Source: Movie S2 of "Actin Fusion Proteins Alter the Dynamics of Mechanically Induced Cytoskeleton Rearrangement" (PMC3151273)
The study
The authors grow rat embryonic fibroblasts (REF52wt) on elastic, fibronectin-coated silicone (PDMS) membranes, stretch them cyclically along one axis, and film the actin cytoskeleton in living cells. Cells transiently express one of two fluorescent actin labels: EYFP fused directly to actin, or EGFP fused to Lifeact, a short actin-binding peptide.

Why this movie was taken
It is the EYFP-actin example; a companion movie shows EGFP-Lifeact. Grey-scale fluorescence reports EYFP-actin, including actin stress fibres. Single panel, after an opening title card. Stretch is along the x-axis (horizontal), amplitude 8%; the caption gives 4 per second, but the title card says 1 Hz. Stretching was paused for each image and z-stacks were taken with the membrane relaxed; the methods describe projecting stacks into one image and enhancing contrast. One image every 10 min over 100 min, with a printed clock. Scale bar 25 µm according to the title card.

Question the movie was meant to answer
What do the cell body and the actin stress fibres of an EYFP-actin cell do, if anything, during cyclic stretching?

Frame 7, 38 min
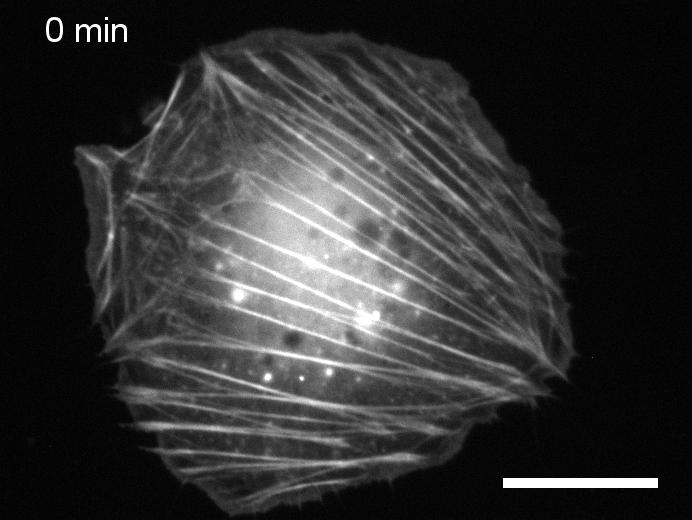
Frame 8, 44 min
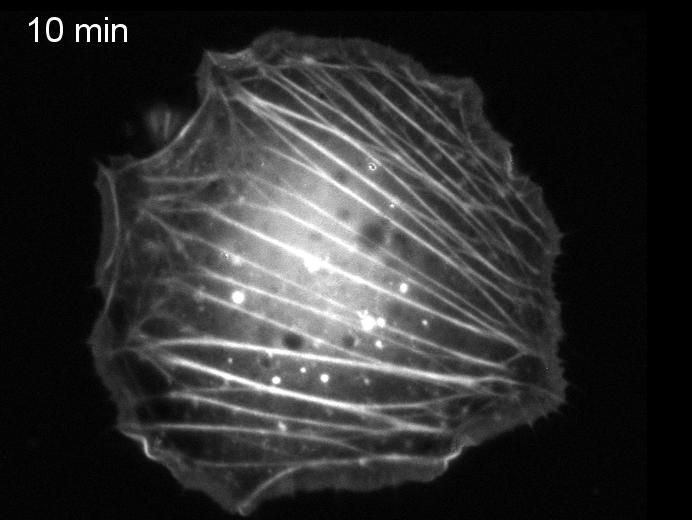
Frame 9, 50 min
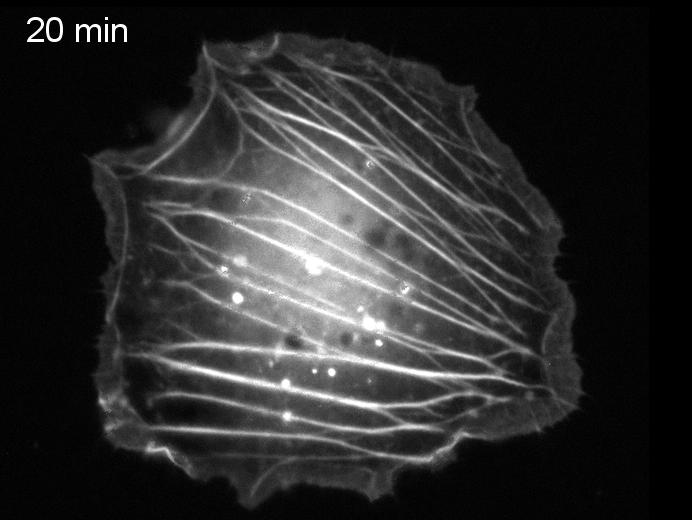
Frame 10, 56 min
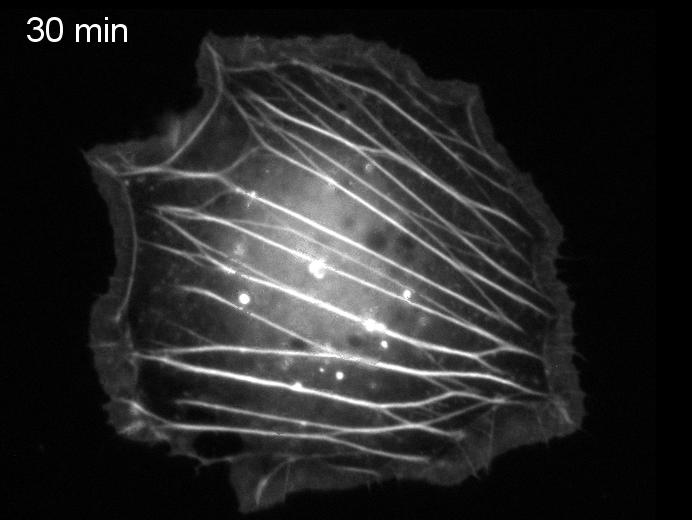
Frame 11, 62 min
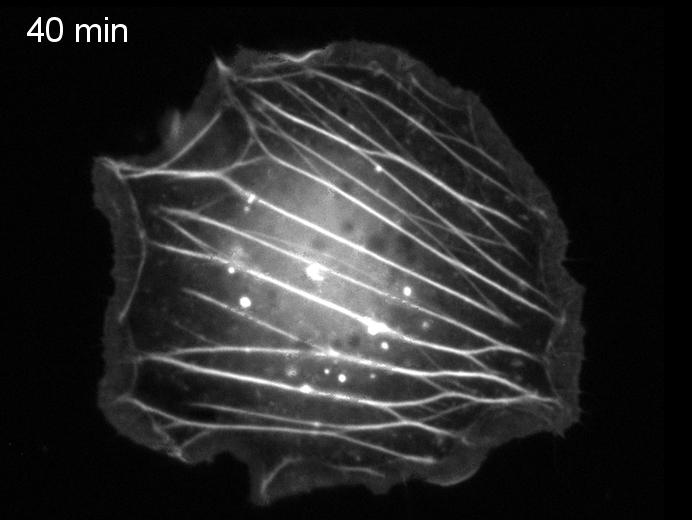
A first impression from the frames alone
Fibres steep to the stretch axis are lost more than fibres along it, the reverse of simple strain avoidance. Seen: the left-edge bundle running nearly across the stretch and the steep crossing meshwork largely disappear by 10-20 min, and the upper-right array keeps thinning. The thick near-axial bundles persist. The notes estimate about half the length lost for fibres tilted more than 30°, against about a quarter near the axis. Known: steep fibres feel less axial strain and are usually the ones that survive. Inference: survival here may follow bundle thickness and anchorage, or stretch may even reinforce near-axial bundles when they cannot turn over fast enough. Starting thickness is confounded with angle.

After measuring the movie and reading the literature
Steep actin fibres fade, merge and turn
In the one stretched cell with fluorescently tagged actin that could be examined, steep cables lost more length than cables along the stretch; part of this is cables merging and swinging about 12 degrees towards the stretch, part is real loss at the cell's edges, and whether stretching causes the difference cannot be tested here.

What is missing comes first. The claim rests on one EYFP-actin cell. No unstretched cell, no adhesion marker and no unscaled intensities are available, so whether stretch causes the pattern is untested.

The pattern itself is real. Interior fibre length at 30-45 degrees to the stretch falls by half in 100 min, against 17% or less below 30 degrees, and fibre fluorescence sorted by angle agrees. Steep strands at the left edge shrink from 422 to 186 pixels in the first 10 min.

Length leaving an angle class is not always fibres lost. Across the whole upper-right tilted field, the fibre count falls to 0.74, each fibre becomes about 1.6 times more prominent, and the summed fluorescence is kept (0.97). The lower near-axial array loses as many fibres (0.63). Two lower fibres are seen to zip into one, and junctions become denser in the inner, middle and lower regions. The upper-right array also turns from 39.5 to 27.9 degrees, while the lower array holds near 7 degrees after 20 min and the middle drifts from 22 to 27. Merging and turning both empty the steep classes without destroying actin.

Other measurements go against this as a full account. In the outer half of the tilted array summed fluorescence falls to 0.70, its share of all fibre fluorescence falls to 0.81, and junctions do not become denser. From 10-20 min onward the lower array keeps its length (1.02) while the outer array keeps 0.70. Real loss therefore contributes. The two regions that lose share, left and outer, are also those whose area shrinks (0.60 and 0.83), so angle is confounded with closeness to a retracting edge. Starting contrast explains little: fibres above 60 degrees do badly in every contrast class, and near-axial fibres do no better than 15-45 degree ones (with imperfect matching).

I put 60% on merging and turning making up more than half of the apparent loss. The Lifeact cell turns strongly across the stretch by the same measures, but it differs in label and is not a test of repetition.

The paper already reports fusion and falling fibre number, and Figure 2B is this cell. It says bundles rotate away from the stretch axis; here one array rotates towards it. Its six-cell mean is flat, so this may be variation between cells. Loss of perpendicular fibres in GFP-actin cells is known after step stretch on soft collagen gel. What is left as new is small: an edge-biased steep loss and a turn in one cell. Signed rotation in many stretched and unstretched EYFP-actin cells would settle it.

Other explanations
1. Stretch selectively removes steep fibres or protects near-axial ones. For: length and fluorescence by angle, outer array and left edge lose share while the lower array gains it. Against: near-axial fibre number falls as much as or more than that of the whole tilted field from 0 min; position-matched survival to 100 min is 74% at 30-45 deg and 50% at 0-15 deg (biased towards dense arrays). No control for stretch. About 20%.
2. Survival set by starting thickness. For: initial ridge strength 20.5 at 0-15, 18.2 at 30-45, 13 above 45 deg. Against: contrast predicts survival weakly (r 0.05-0.20); within contrast classes >60 deg fibres do badly in every class and 0-15 deg fibres do no better than 15-45 deg ones. Adhesion size unmeasured. About 15% as a main cause.
3. Location, not angle: fibres near retracting edges are lost. For: the losing regions are those whose area shrinks (left 0.60, outer 0.83; inner, middle, lower 1.00-1.03). Share per area is about unchanged in the outer region. Angle and edge position are confounded here. About 45% as the cause of the real-loss part.
4. Buckling of nearly perpendicular fibres by lateral narrowing of the membrane: untested, about 10%.
5. Bleaching, focus or display: in-cell mean falls 27% and thin fibres could sink below threshold; cannot turn one array only. About 10% as a main cause.
6. Rigid cell rotation: excluded as the main cause, since lower and middle arrays do not turn with the upper-right one.

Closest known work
Nearest: PMC3151273 (source, opened), the same cell: fusion and falling fibre number reported. Left as new: the steep, edge-biased loss and a 12-deg turn towards the stretch in this one cell.
PMC3933569 (passages opened): U2OS GFP-actin; after a 10% step stretch on collagen gel, perpendicular fibres disassembled after about 20 min and new ones formed along stretch; on collagen-coated silicone under cyclic stretch cells aligned perpendicular. Same: steep fibres lost. Differs: soft gel, step stretch, new assembly.
PMC8292395 (passages opened): NRK cells with myosin II inhibited orient along cyclic stretch. Relevant only if EYFP-actin weakens myosin action (inference).
PMC2930005 (passages opened): U2OS GFP-actin under equibiaxial cyclic stretch; retraction, no obvious rise in turnover.
PMC3810461 (passages opened): Lifeact NIH3T3 spreading under 8% stretch; arc bundles parallel to stretch seemed thicker early, perpendicular fibres later.
PMC4714978 (passages opened): unstretched U2OS; lateral fusion of arcs into thick bundles.

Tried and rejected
My first conclusion, that the tilted array loses no fluorescence, was too broad: it holds for transects across the whole upper-right field but not for the outer half or for its share of fibre fluorescence, and has been withdrawn. The within-frame upper/lower ratio (1.16-fold rise, CI 1.04-1.29) dips to 1.10 at 20 min and is partly driven by the first frame's lower array, so it is not relied on. Phase-correlation registration gave shifts of opposite sign; survival was redone with block tracking, still only supporting because the cell deforms. Hand-placed transects were replaced. The structure tensor detects the known turn in Movie S1 (folded angle 24 to 73 deg).

